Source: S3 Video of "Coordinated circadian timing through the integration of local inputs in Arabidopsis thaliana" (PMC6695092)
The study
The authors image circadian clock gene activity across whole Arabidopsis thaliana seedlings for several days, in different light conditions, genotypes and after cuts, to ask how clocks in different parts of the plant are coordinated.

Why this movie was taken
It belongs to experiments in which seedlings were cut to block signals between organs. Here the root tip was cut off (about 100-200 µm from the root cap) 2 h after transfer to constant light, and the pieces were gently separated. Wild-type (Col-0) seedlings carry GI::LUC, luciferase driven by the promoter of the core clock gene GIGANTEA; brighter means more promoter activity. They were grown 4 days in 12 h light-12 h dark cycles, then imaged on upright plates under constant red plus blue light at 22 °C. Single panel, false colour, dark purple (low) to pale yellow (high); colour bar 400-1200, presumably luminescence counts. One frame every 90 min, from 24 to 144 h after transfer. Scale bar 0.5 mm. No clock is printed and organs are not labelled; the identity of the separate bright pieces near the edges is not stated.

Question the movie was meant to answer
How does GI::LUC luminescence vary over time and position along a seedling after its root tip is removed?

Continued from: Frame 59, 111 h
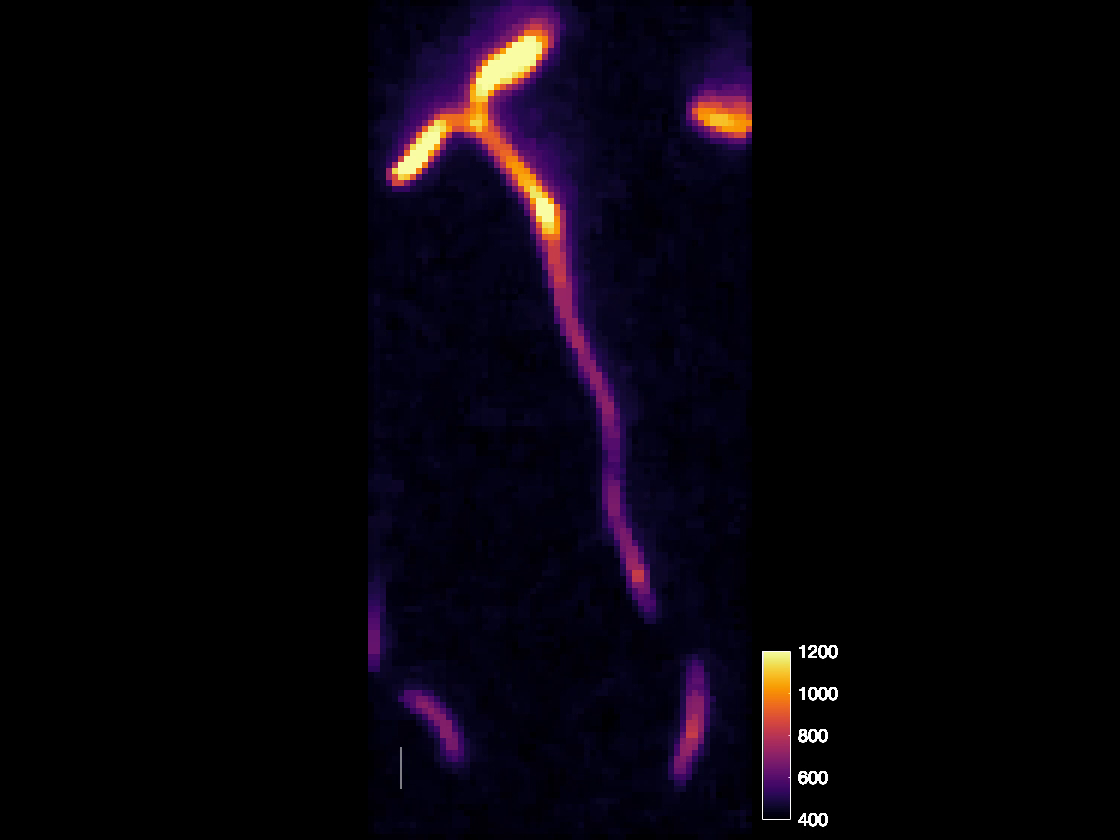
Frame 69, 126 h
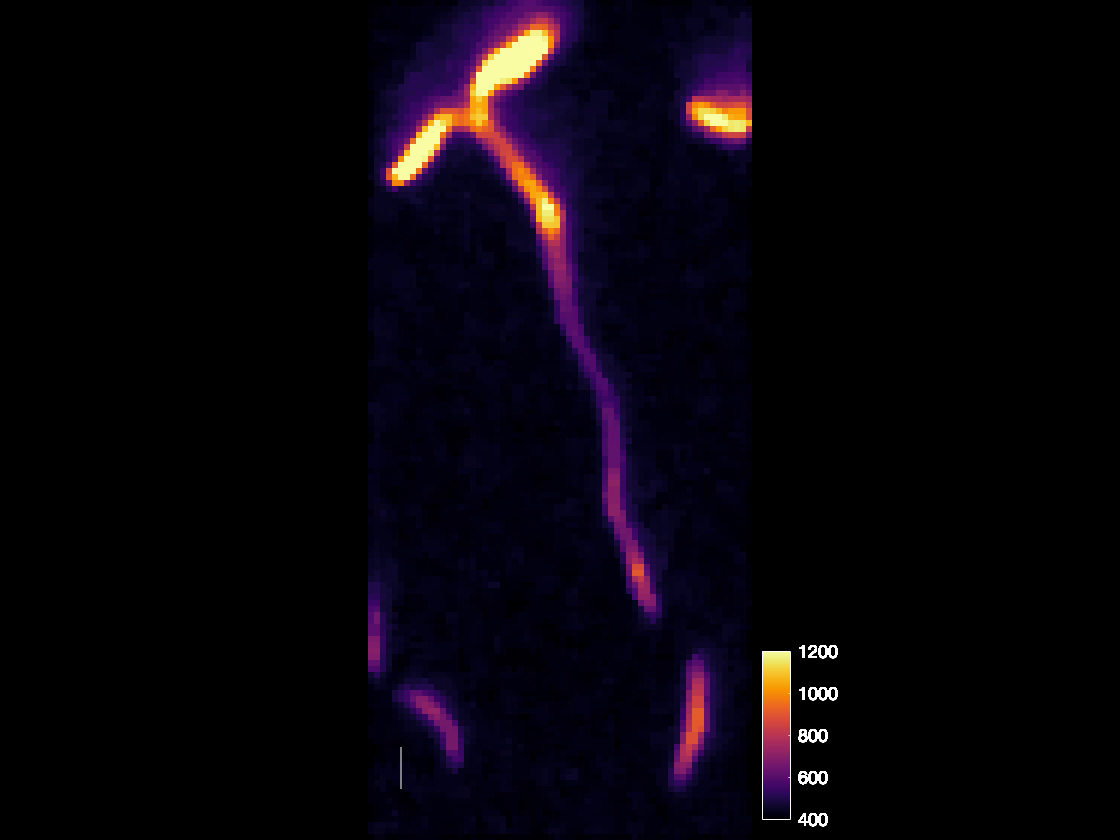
The root's clocks go through another trough and switch GI on for a fourth time, keeping their order more than 120 h after the tip was lost. Just behind the cut, GI::LUC bottoms out near 117-119 h at roughly 700 and recovers to about 900 by 126 h. The bend follows from about 120 h, reaching nearly 700, while the upper-mid root fades to around 550-600 and has hardly turned. Tissue just below the hypocotyl-root junction rises from about 122 h, so the middle is last again.

Lower-root troughs still lie about 30 h apart, so rhythm generation persists although levels are lower, as expected if cells are drifting apart or damping.

The piece below the cut turns near 114 h and crests at about 123 h, still ahead of the root. Its last two crests are about 30 h apart and its trough again leads by 4-5 h, so this cycle does not strengthen my suggestion of a shorter period. The lower-left piece swings only from about 645 to 715, but in step with it. The cotyledon blades turn near 112-113 h, as their saturated part begins to expand, whereas the junction and hypocotyl dip until about 120-124 h. The shoot is therefore cycling with cotyledons leading and hypocotyl late.

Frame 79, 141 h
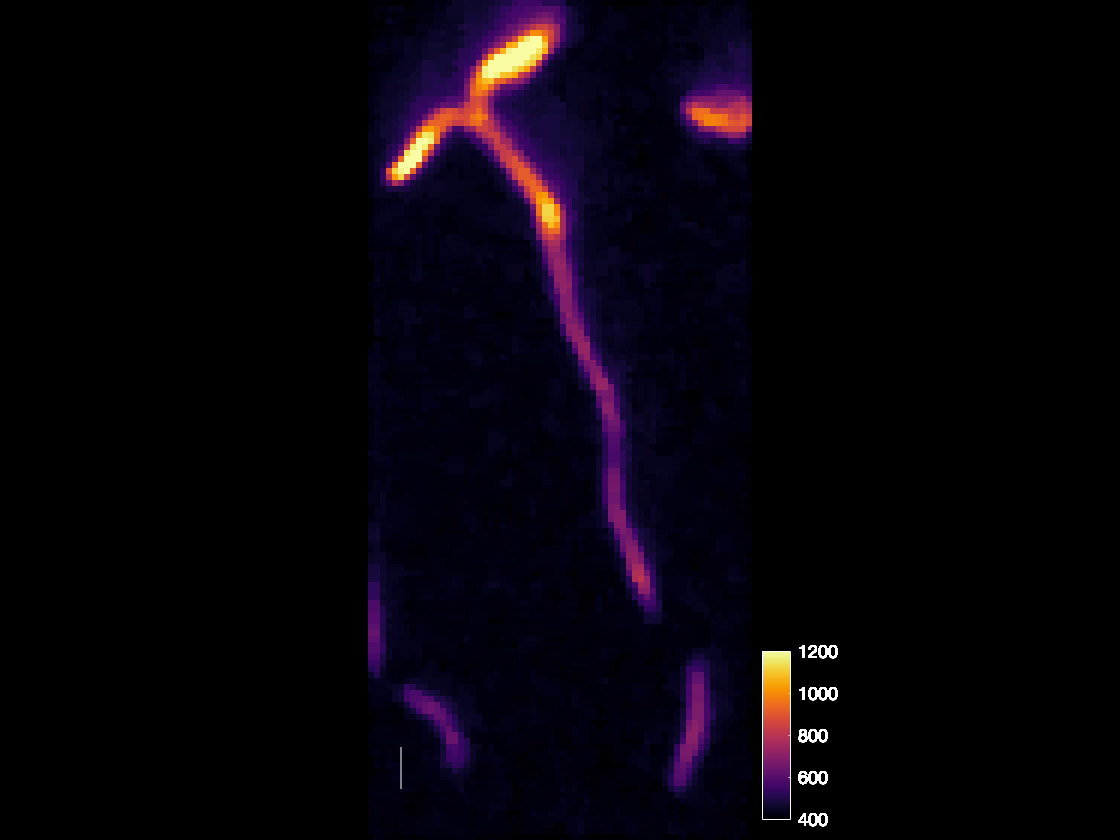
The root's clocks complete a fourth peak and begin switching GI off again, with the same spatial order. Just behind the cut, GI::LUC crests near 129-130 h at about 1,000 and falls to roughly 800 by 141 h. The bend reaches about 800-850 between 130 and 134 h, then drops to about 650-700, while the upper-mid root climbs from around 600 to 700 by 134 h and holds near that level. The upper-mid root therefore again matches or slightly exceeds the bend.

Crests behind the cut remain about 30 h apart. The bend's crest is about as high as the last one, so the damping I noted has not clearly continued there. Locally generated rhythms with staggered phases thus keep ordering the root without its tip; local coupling remains a plausible aid, untested here.

The piece below the cut falls until about 140 h, its crest having led the root's by some 7 h. The cotyledon blades dim clearly: their saturated part starts shrinking after about 127 h and is less than half as large by 138-140 h. The hypocotyl falls only after about 132-134 h, so the cotyledons again lead it. The unidentified upper-right piece dims with the blades, as a neighbour's cotyledon might.

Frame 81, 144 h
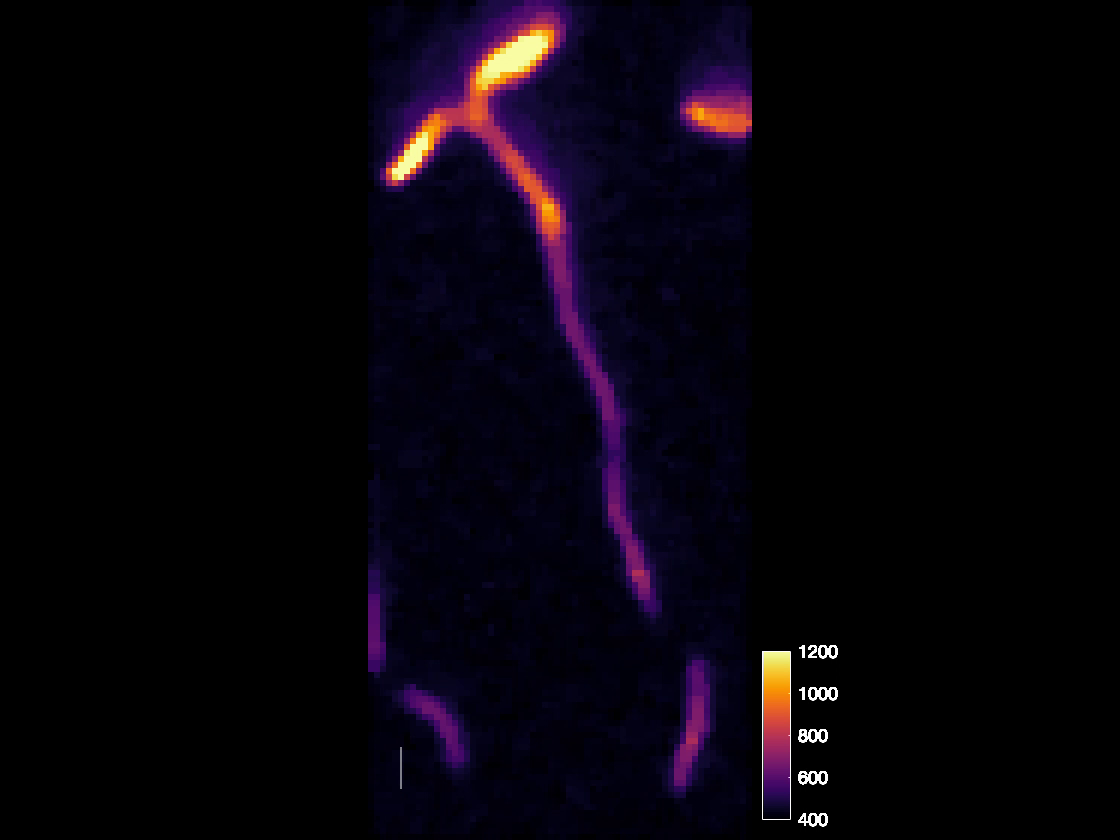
The root's clocks are still repressing GI as the recording ends, while the cotyledons and the piece below the cut seem to be starting another rise. In the upper root GI::LUC slips from about 700 to 620-650 and the bend stays low, near 600-650. The spot behind the cut, close to 750-800, has nearly stopped falling but shows no clear upturn. At the hypocotyl-root junction expression drops from about 1,100 to 1,000, and the hypocotyl dims too, so that part of the shoot is still in its later decline.

The cotyledon blades, by contrast, are brightening: their saturated part regrows by about a fifth in one and two fifths in the other. The lower half of the piece below the cut brightens from about 700 to 730-750. That change is small, but it comes roughly 27 h after the piece's last upturn, close to its earlier cycles.

Overall, ordered rhythms persist to 144 h without the tip, so the tip is not needed to sustain them. Without an uncut root here, its influence on phase or period remains open, and coupling is still inferred.

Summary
Each seedling cell carries a clock whose feedback loop turns the GIGANTEA promoter on and, probably through evening and then dawn repressors, off again; GI::LUC follows with some lag. Constant light supplies no daily cue, so continuing rhythms are generated internally.

Without its tip, the root kept cycling to 144 h. After a trough near 28-33 h, expression crested near 41, 69-72, 99-104 and 130-135 h, roughly 30 h apart. Every rise began near the cut and, slightly later, below the hypocotyl-root junction, and reached the upper-mid root last, about 5 h after the cut end in all four cycles. Peaks fell until about 100 h, then clearly fell no further at the bend. Drifting phases, damping or slow luciferin loss could explain the decline.

The shoot cycled too. The saturated part of the cotyledon blades shrank and regrew, with minima near 55, 85, 112 and 140 h, roughly 28 h apart. The hypocotyl lagged, with minima near 61, 90 and 124 h. The separate piece below the cut also cycled, its troughs leading the cut root by about 3 h at first and 4-5 h later, and its last crest by about 7 h.

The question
GI::LUC oscillates along the whole visible root after tip removal, with level and phase both varying by position. The shoot is brightest, the middle root dimmest, and a spot near the cut remains locally high. The lower root leads: it turns up first near 28, 58, 88 and 118 h, and the gradient between bend and upper root reverses by 78, 111 and 141 h.

The movie answers the descriptive question clearly for the root but only partly for the shoot, where saturation hides the blades' levels though not the timing of their swings. It shows the tip is not needed to sustain ordered rhythms. The uncut seedling of S1 Video shows the same converging pattern and a mid-root period near 30 h, so the cut did not obviously alter either. With one seedling each, a small effect on phase or period cannot be excluded, and neither movie tests coupling. Models with faster shoot and root-tip clocks joined by local coupling reproduce such waves in intact seedlings (PMC8935279, PMC5988422).

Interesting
1. The piece below the cut lengthens from about 0.9 to 1.5 mm and bends, and the lower-left piece lengthens from about 0.65 to 1.1 mm, whereas the cut root does not extend. These pieces may be excised tips still growing, which would explain why they exceed the stated cut length. Growth is fairly certain, identity less so. Imaging from the moment of cutting with a meristem marker would test this.

2. The bright spot lies roughly 0.4-0.5 mm from the root's end, not at the wound itself, and persists to 144 h. This suits dense young cells or an emerging primordium better than a purely local wound response. Confidence is moderate; nuclear counts, a constitutive luciferase and DR5 imaging would help.

3. In the last three rises, the piece below the cut leads the upper-mid root by about 9, 10 and 11 h. The attached tip in S1 Video leads its mid root by about 8, 9.5 and 11 h. If the piece is a tip, it keeps a tip's fast timing without connection to the root, which favours a locally set clock speed. Confidence is low to moderate with one plant each; replicated cut and uncut roots, with period fitting, would test it.

